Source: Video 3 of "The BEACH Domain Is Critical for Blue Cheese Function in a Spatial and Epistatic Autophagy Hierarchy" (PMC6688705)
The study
The authors ask how Bchs, a large BEACH-domain adaptor protein related to human ALFY, relates to autophagy and neuron survival. They use fly larvae and living primary neurons cultured from third-instar larval brains.

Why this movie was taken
It belongs to a live-imaging set comparing basal conditions, nutrient starvation and huntingtin (Htt) expression. Here neurons were transfected with Htt carrying a short, 15-glutamine repeat (Q15), the counterpart to the expanded Q128 form. Elav-Gal4 drives GFP-bchs-1 (green, the longest Bchs isoform) and RFP-Atg5 (red, early autophagic compartments). It is a single merged view of one focal plane, deconvolved, with about 10 min between frames; the printed clock runs from about 0:10 to 3:20 (h:min). The scale bar is labelled 10, presumably µm.

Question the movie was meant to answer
How are the green and red signals distributed in these neurons, how do they lie relative to each other, and does this change over time?

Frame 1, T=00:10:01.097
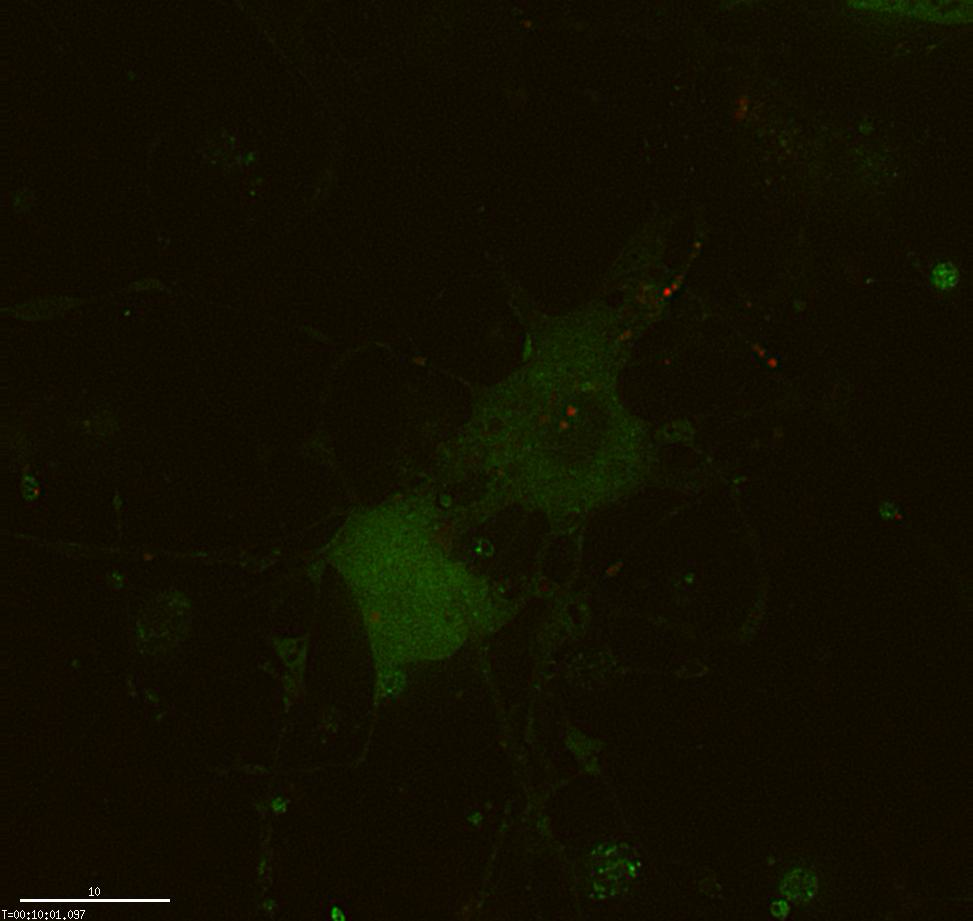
These are cultured larval brain neurons making GFP-Bchs and, most likely, RFP-Atg5, together with Htt-Q15, for which no separate signal can be identified. Atg5, joined to Atg12, works on the growing phagophore, where it helps attach Atg8 to the membrane, and it normally leaves once the autophagosome closes. Atg5 puncta therefore suggest early autophagic membranes. Bchs resembles human ALFY, which in other cells links ubiquitinated protein aggregates to Atg5 and to PI3P-containing membranes. Because Q15 is too short to aggregate readily, this neuron pair tests whether Bchs joins Atg5 compartments without an expanded-polyglutamine load.

At this first time point, most Bchs is apparently cytosolic. It fills two adjoining cell bodies almost evenly, about twice as strongly in the lower one, and is weaker in a rounded area of the upper soma that is probably its nucleus. Atg5 is instead concentrated in a few puncta about half a micrometre wide: a pair at the edge of that presumed nucleus, and others in the upper neuron's broad process and along thin neurites nearby. The brightest Atg5 puncta show little matching Bchs, so the two proteins look largely separate. The exception is the small outermost site in the process, where a Bchs spot coincides with Atg5 within the optical limit. Small round Bchs-rich bodies outside the somata may be cell fragments or swollen neurites. One frame cannot show whether the puncta are forming, moving or maturing.

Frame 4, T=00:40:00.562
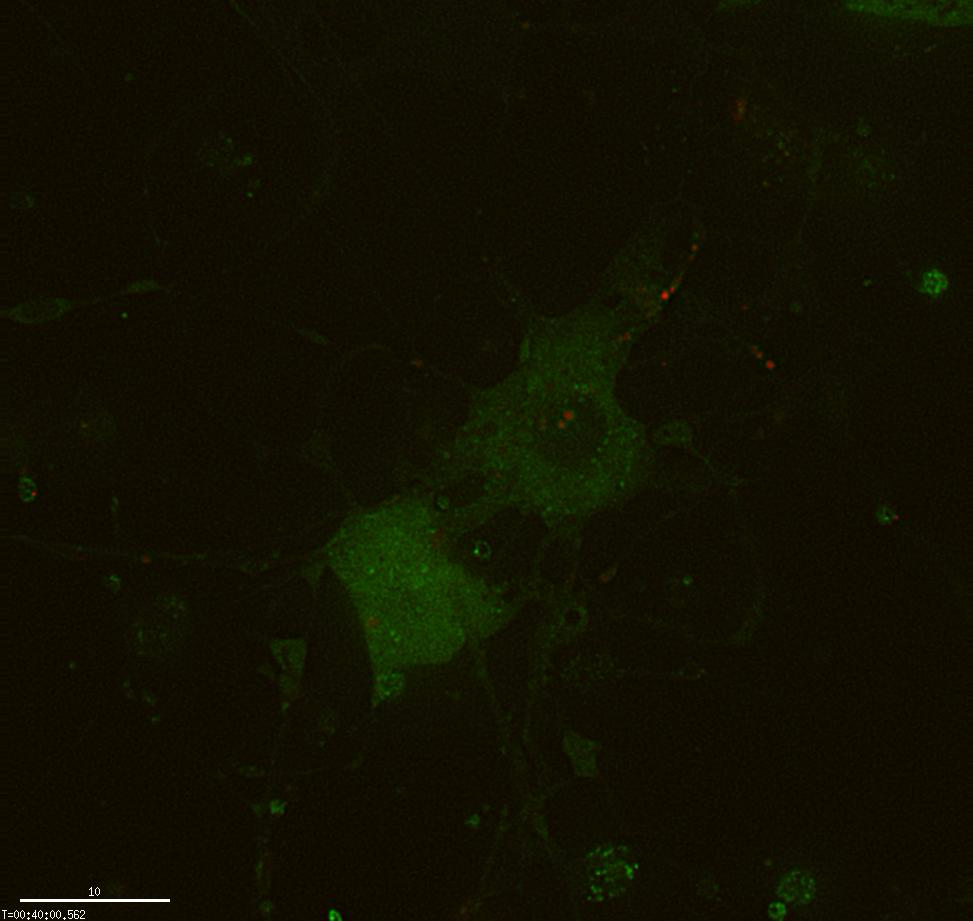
Some Bchs appears to be gathering from the cytosol into small puncta, most likely on vesicles or in small protein assemblies. Both somata looked almost even at 10 min. Fine Bchs grains then build up over successive time points, and by 40 min distinct dots are scattered through the lower soma and the cytoplasm around the upper neuron's presumed nucleus. Most Bchs stays diffuse. Because both cells change together, a small focus shift could contribute by sharpening grains that were already there.

The Atg5 compartments hardly respond. The pair beside the nucleus and the puncta in the broad process and nearby neurite keep their places for 30 minutes, and the new Bchs dots do not gather on them. Bchs clustering therefore does not visibly depend on these Atg5 sites. In other cells Atg5 usually stays on a forming autophagosome for only minutes, so the earlier reading of these puncta as growing phagophores is weaker: they may be stalled membranes, clusters of overexpressed Atg5 or autofluorescent lysosomes.

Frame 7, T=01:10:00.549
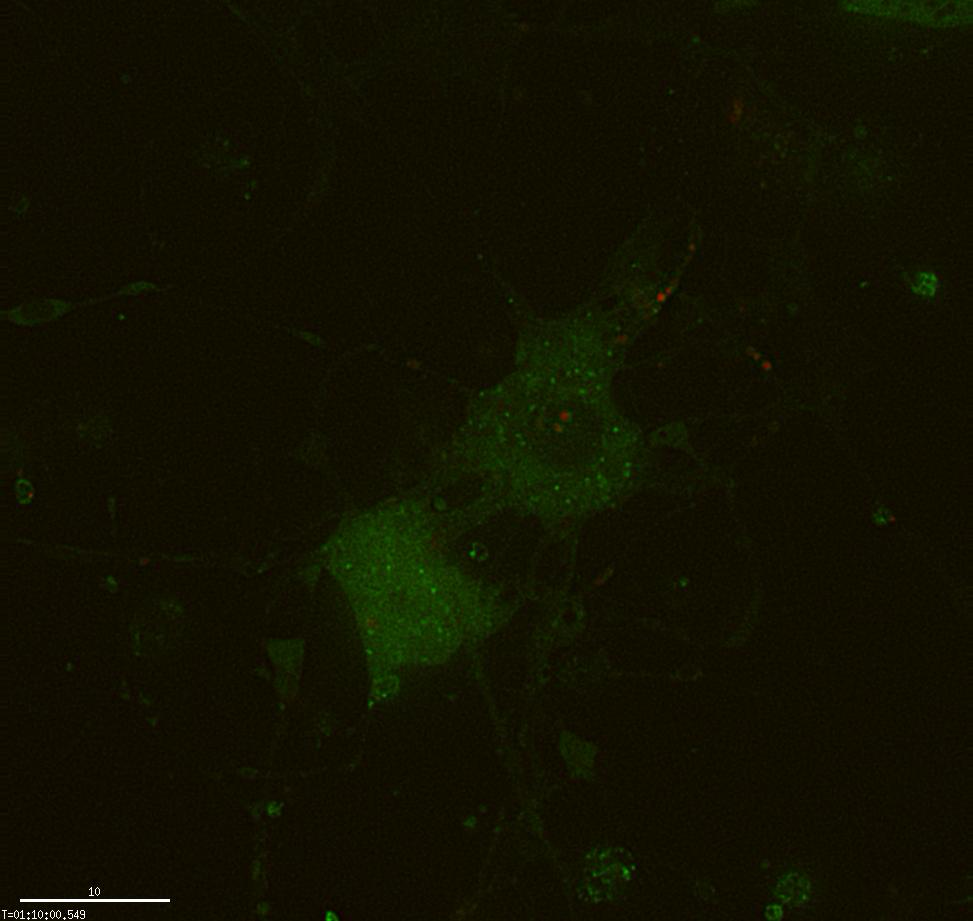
Bchs keeps gathering into discrete puncta, and by 70 min this is clear in both neurons. The upper soma shows it best: bright dots now ring the presumed nucleus and reach the base of the broad process, with roughly twice as many as at 40 min. The cytosol between them does not visibly dim, which does not argue against recruitment from it, because the dots hold only a few percent of the Bchs signal; new Bchs synthesis or delivery from out of focus could also contribute. The dots strengthen over several time points while the Atg5 puncta keep their width, so a focus shift alone is now a less likely explanation.

The dots are probably Bchs on endosomal vesicles, where human ALFY gathers in a PI3P-dependent way (PMC8919339), but lysosomes, protein clusters or a response to repeated illumination remain possible. Their pattern in the somata changes between time points, so they probably move or turn over. One dot in a thin neurite just outside the upper soma behaves differently: it has held its place since about 40 min and brightened, as if docked.

The Atg5 puncta still hold their places but are about a quarter dimmer than at the start, most simply by bleaching, and most Bchs dots lie apart from them. The smaller perinuclear punctum fades somewhat and looks more mixed, a hint of overlap too weak to call recruitment.

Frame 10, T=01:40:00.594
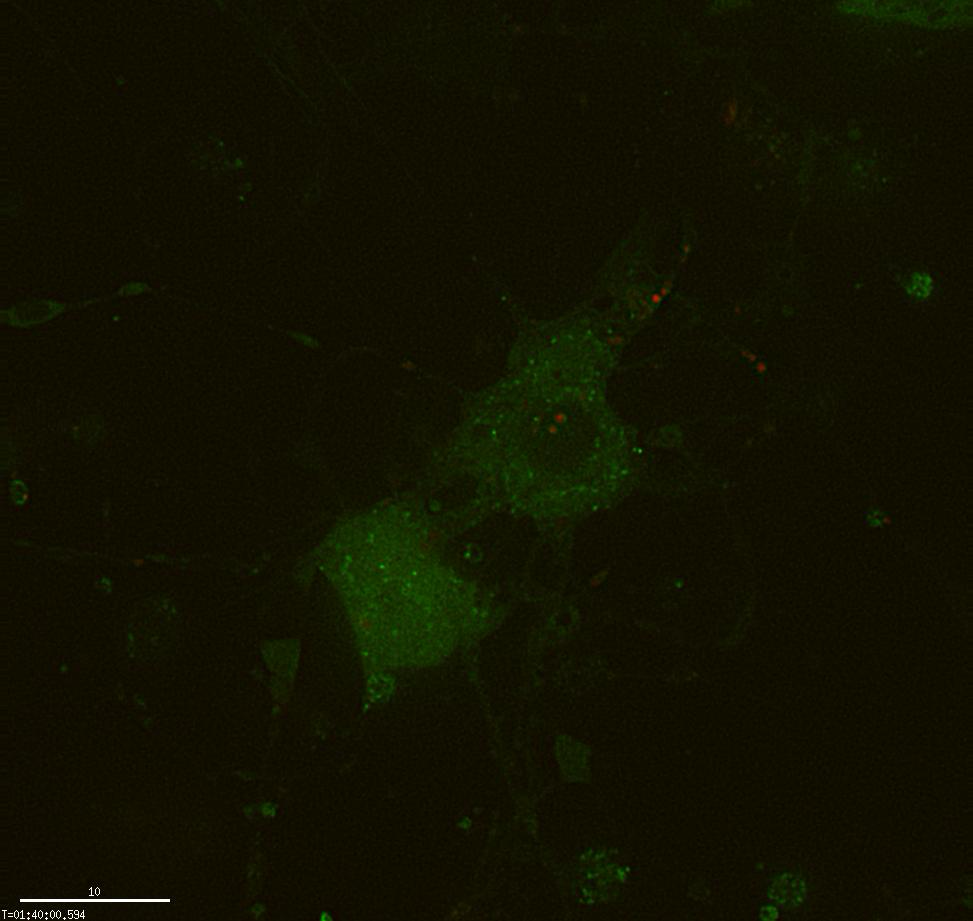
Bchs clustering appears to level off: both neurons keep a population of Bchs dots above a persistent cytosolic pool, with no clear further gain over this half hour. The dots change arrangement at each time point, so the puncta are probably mobile or exchanging Bchs with the cytosol, although 10-minute sampling cannot follow individual ones. By 90 to 100 min, some dots in the upper soma form short rows and streaks beside and below the presumed nucleus. Vesicles lined up along microtubules or on elongated endosomes could produce this, as could movement during the scan.

The Atg5 compartments stay put, now for about 90 minutes, which further weakens the idea that they are individual growing phagophores. Bchs dots still lie mostly apart from them. The smaller perinuclear punctum, which I described as fading and perhaps gaining Bchs, dims and then becomes distinct again, so that change was probably focus or noise rather than recruitment.

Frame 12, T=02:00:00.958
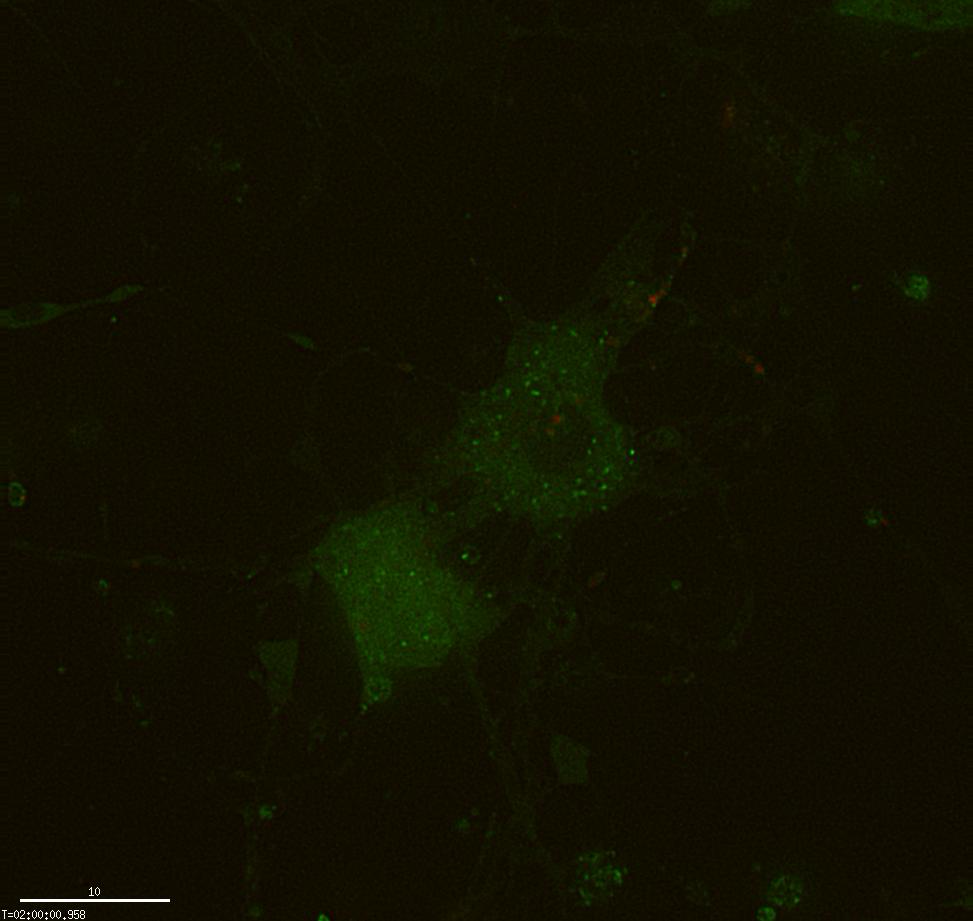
Bchs clustering stays level and the population keeps rearranging. By 120 min the short rows near the presumed nucleus have given way to separate dots, a few of them brighter than before, but their number falls only slightly and their width stays near 0.35 µm, close to the optical limit. That is little evidence for fusion of Bchs-bearing vesicles or growth of protein clusters; it fits compartments that move, or exchange Bchs with the cytosol, in a balanced pool. The dot held in the thin neurite outside the upper soma remains in place and is now much brighter than when it appeared, so at least one Bchs compartment is stable for well over an hour. The lower neuron has fewer dots than an hour earlier and keeps a strong diffuse pool, so the two cells may differ in Bchs level or physiological state.

The Atg5 sites persist, but the perinuclear pair and the brightest process punctum dim together by more than a third within 10 minutes, and the latter looks drawn out, with a Bchs dot touching its edge. Simultaneous dimming at separate sites points to a focus shift rather than Atg5 loss. Bchs dots still lie mostly beside or apart from these sites, so clustering shows no general recruitment to Atg5 compartments.

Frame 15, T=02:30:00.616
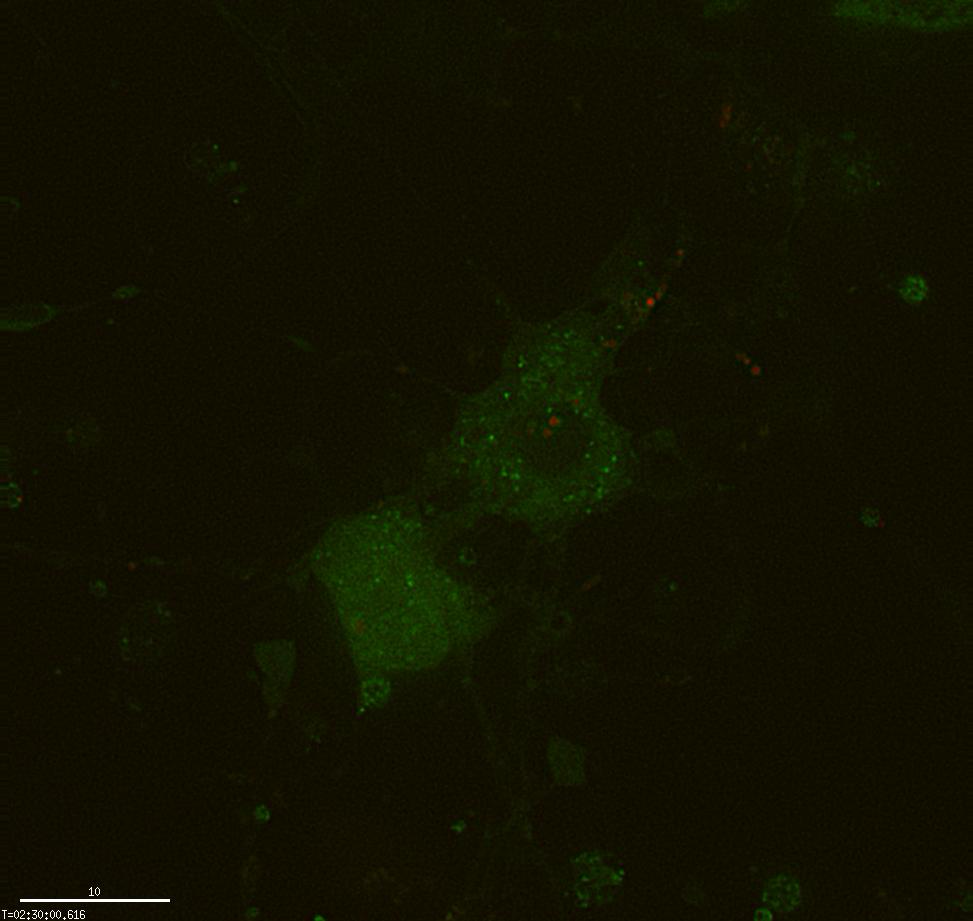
The upper neuron keeps redistributing Bchs among small compartments without making fewer or larger ones. Its dots bunch on one side of the presumed nucleus at 130 min, then a short streak appears near the process base at 140 min. By 150 min bright dots are mixed with fine grains and a mottled cytoplasm. Vesicle traffic or Bchs exchange with the cytosol could each cause this. Not every dot moves: one at the process base holds the same spot at 130, 140 and 150 min, about 0.6 µm from an Atg5 site, which suggests tethering near that site rather than joining it. The lower neuron still holds mostly diffuse Bchs with scattered dots, but its diffuse pool is now nearly a fifth weaker than at the start, while the upper neuron's is unchanged. Bleaching alone should dim both, so focus, or a real difference in Bchs supply, probably adds to it.

The perinuclear Atg5 pair is sharp and round again, and the brightest process punctum is compact, so much of their dimming at 120 min was temporary, although they remain about a fifth to a quarter below their starting brightness. Thin neurites fade meanwhile, suggesting a focus shift that could also alter the Bchs texture. After about 140 minutes these Atg5 sites look like long-lived structures, and Bchs dots still lie mainly beside them, without clear recruitment.

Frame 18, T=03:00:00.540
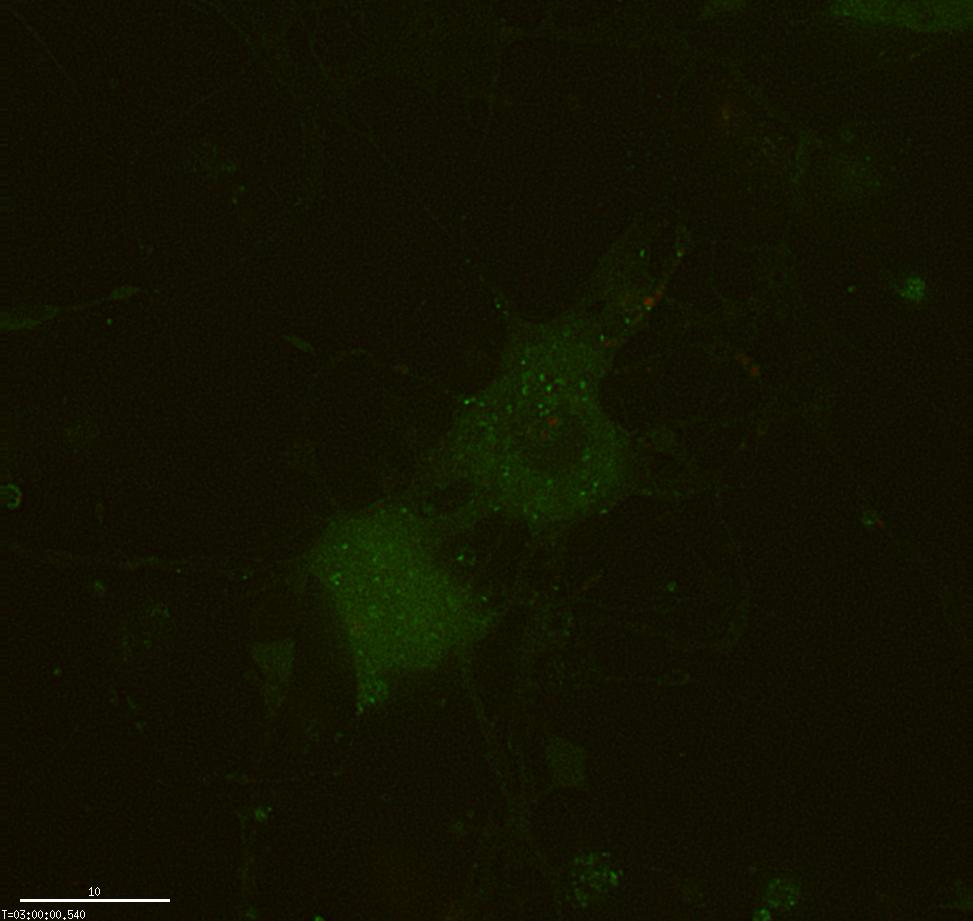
Bchs now occupies both changing and held compartments. In the upper soma, many fine grains at 160 min give way to brighter, sparser dots near the cell edges at 170 min; by 180 min the cytosol is smoother, with dots clustered between the presumed nucleus and the broad process. Other dots stay put: one at the soma margin beside a neurite recurs at the same spot at 160, 170 and 180 min, the thin-neurite dot seen since 40 min is still there, and the dot at the process base does not move. These sites are probably docked or tethered, while the perinuclear population is more mobile or exchanges Bchs faster. The lower neuron still has scattered dots in a strong diffuse pool.

The Atg5 puncta keep their places but dim, while thin neurites sharpen, as expected if focus moves toward the substrate; the same shift could make the soma look smoother. Bchs dots now lie along the process beside Atg5, including one held about half a micrometre from the brightest punctum over all three time points. Close, lasting neighbours suggest that the two compartments can share a location without merging. At the outer process site, where Bchs and Atg5 already coincided at 10 min, the Bchs spot is especially bright at 180 min, but a single time point cannot establish further recruitment.

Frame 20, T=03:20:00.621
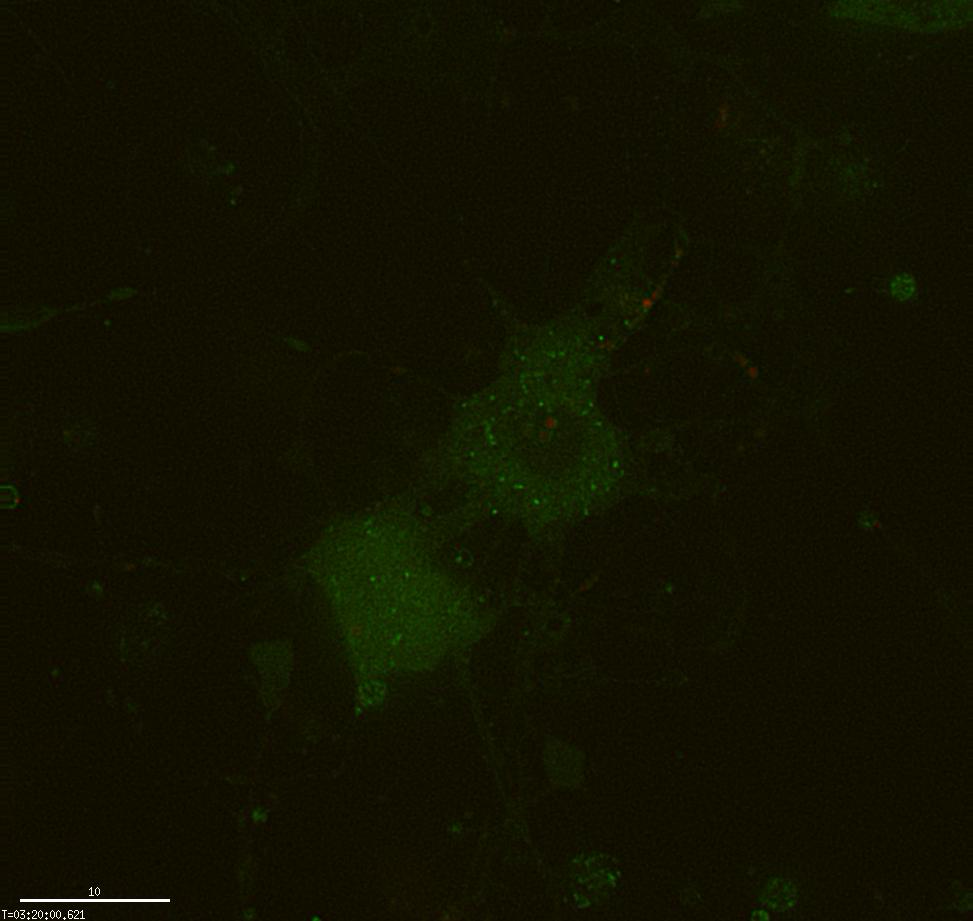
Bchs keeps rearranging on small compartments without settling into a new state. In the upper neuron, the cluster between the presumed nucleus and the process disperses over 190 to 200 min into dots around the nucleus, plus short rows on one side and toward the process, again consistent with vesicles along microtubules or elongated endosomes. The margin dot beside the neurite grows fainter but is still at the same spot, now for about 40 minutes, and dots along the broad process also recur in place, which supports docking at some sites. The lower neuron ends with sparse dots in a diffuse pool about a quarter weaker than at 10 min, while the upper neuron's diffuse pool is nearly unchanged; the cause of that difference is not visible here.

The larger perinuclear Atg5 punctum is somewhat clearer than at 180 min while thin neurites fade, so focus explains part of its dimming. It does not return to its earlier brightness: the larger punctum is near half its starting level and the smaller one is barely visible. Separate sites in the process and neurites have faded too, which points to bleaching first, although some Atg5 loss is possible. The outer process site still has mixed Bchs and Atg5 signal, as it did at 10 min, so close contact or overlap there is long-standing and becomes more obvious as Atg5 fades. Elsewhere Bchs dots lie beside Atg5 or apart from it. Over 190 minutes, then, Bchs is dynamic, Atg5 sites are long-lived, and there is no general recruitment; without a Q128 comparison, this cannot be attributed to Q15.

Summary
Bchs is a large BEACH-domain adaptor whose FYVE domain can bind PI3P on membranes, while Atg5 helps load Atg8 onto growing phagophores. At 10 min, two larval neurons hold Bchs almost evenly in their cytosol, with less in the upper neuron's presumed nucleus. Over the next hour both neurons gather some Bchs into small dots about 0.35 µm wide, clear by 70 min, probably on endosomal vesicles or in protein clusters. In the upper neuron the dots then level off, holding a few percent of the Bchs signal, and keep changing arrangement: rows at 100 min, separate dots at 120 min, mixed with fine grains at 150 min, around the presumed nucleus and in rows again at 200 min. A few dots stay put, in a thin neurite from about 40 min and later at the soma margin and in the broad process. The lower neuron's dots become sparse again, and its diffuse pool, stronger throughout, falls by about a quarter. The presumed Atg5 sites beside the nucleus and in the broad process hold their places throughout, so they do not behave like individual growing phagophores. They lose about half or more of their brightness, probably by bleaching, with extra dips from focus. Neither neuron visibly collapses or loses its main processes.

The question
The movie answers this partly. Bchs is mostly cytosolic at 10 min, then both cytosolic and punctate from about 40 min, clearly so at 70, 120, 150 and 200 min. Atg5 stays in a few long-lived puncta. The two lie mainly apart or side by side at all these times, and growing Bchs clustering brings no general recruitment to Atg5. The exception is the outer process site, where Bchs and Atg5 coincide or touch from 10 min to the end. In the broad process, some Bchs dots are held about half a micrometre from Atg5 for tens of minutes late in the movie. A single focal plane, 10-minute sampling and an uncertain red marker prevent a firm conclusion. Without untransfected and Q128 neurons, nothing here can be attributed to Q15.

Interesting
Both neurons move Bchs into dots during the first hour. This could be PI3P-dependent recruitment to early endosomes, as for human ALFY (PMC8919339), or stress from illumination or handling. I am fairly confident of the change, since the Atg5 puncta stay equally sharp meanwhile, but not of its cause. Neurons imaged only at the start and end, a Vps34 inhibitor and a FYVE-mutant Bchs would separate these.

The presumed Atg5 puncta last about 190 minutes, whereas Atg5 stays about 100 seconds on forming autophagosomes in mouse neurons, and stalled membranes there can persist longer (PMC6634969). The puncta could be stalled membranes, overexpression clusters, sites of repeated autophagosome formation or autofluorescent lysosomes. Persistence is well supported, identity is not. Photobleaching recovery, Atg8 and lysosome markers, and neurons lacking RFP would test it.

The more Bchs-rich lower neuron keeps more of its Bchs diffuse: dots hold roughly 1% of its signal, against about 3% in the upper neuron. Limited membrane binding sites might saturate, leaving the excess in the cytosol; its greater cell depth in this plane could also contribute. With only two cells this is a weak guess. Measuring the punctate fraction against total Bchs in z-stacks of many neurons would test it.

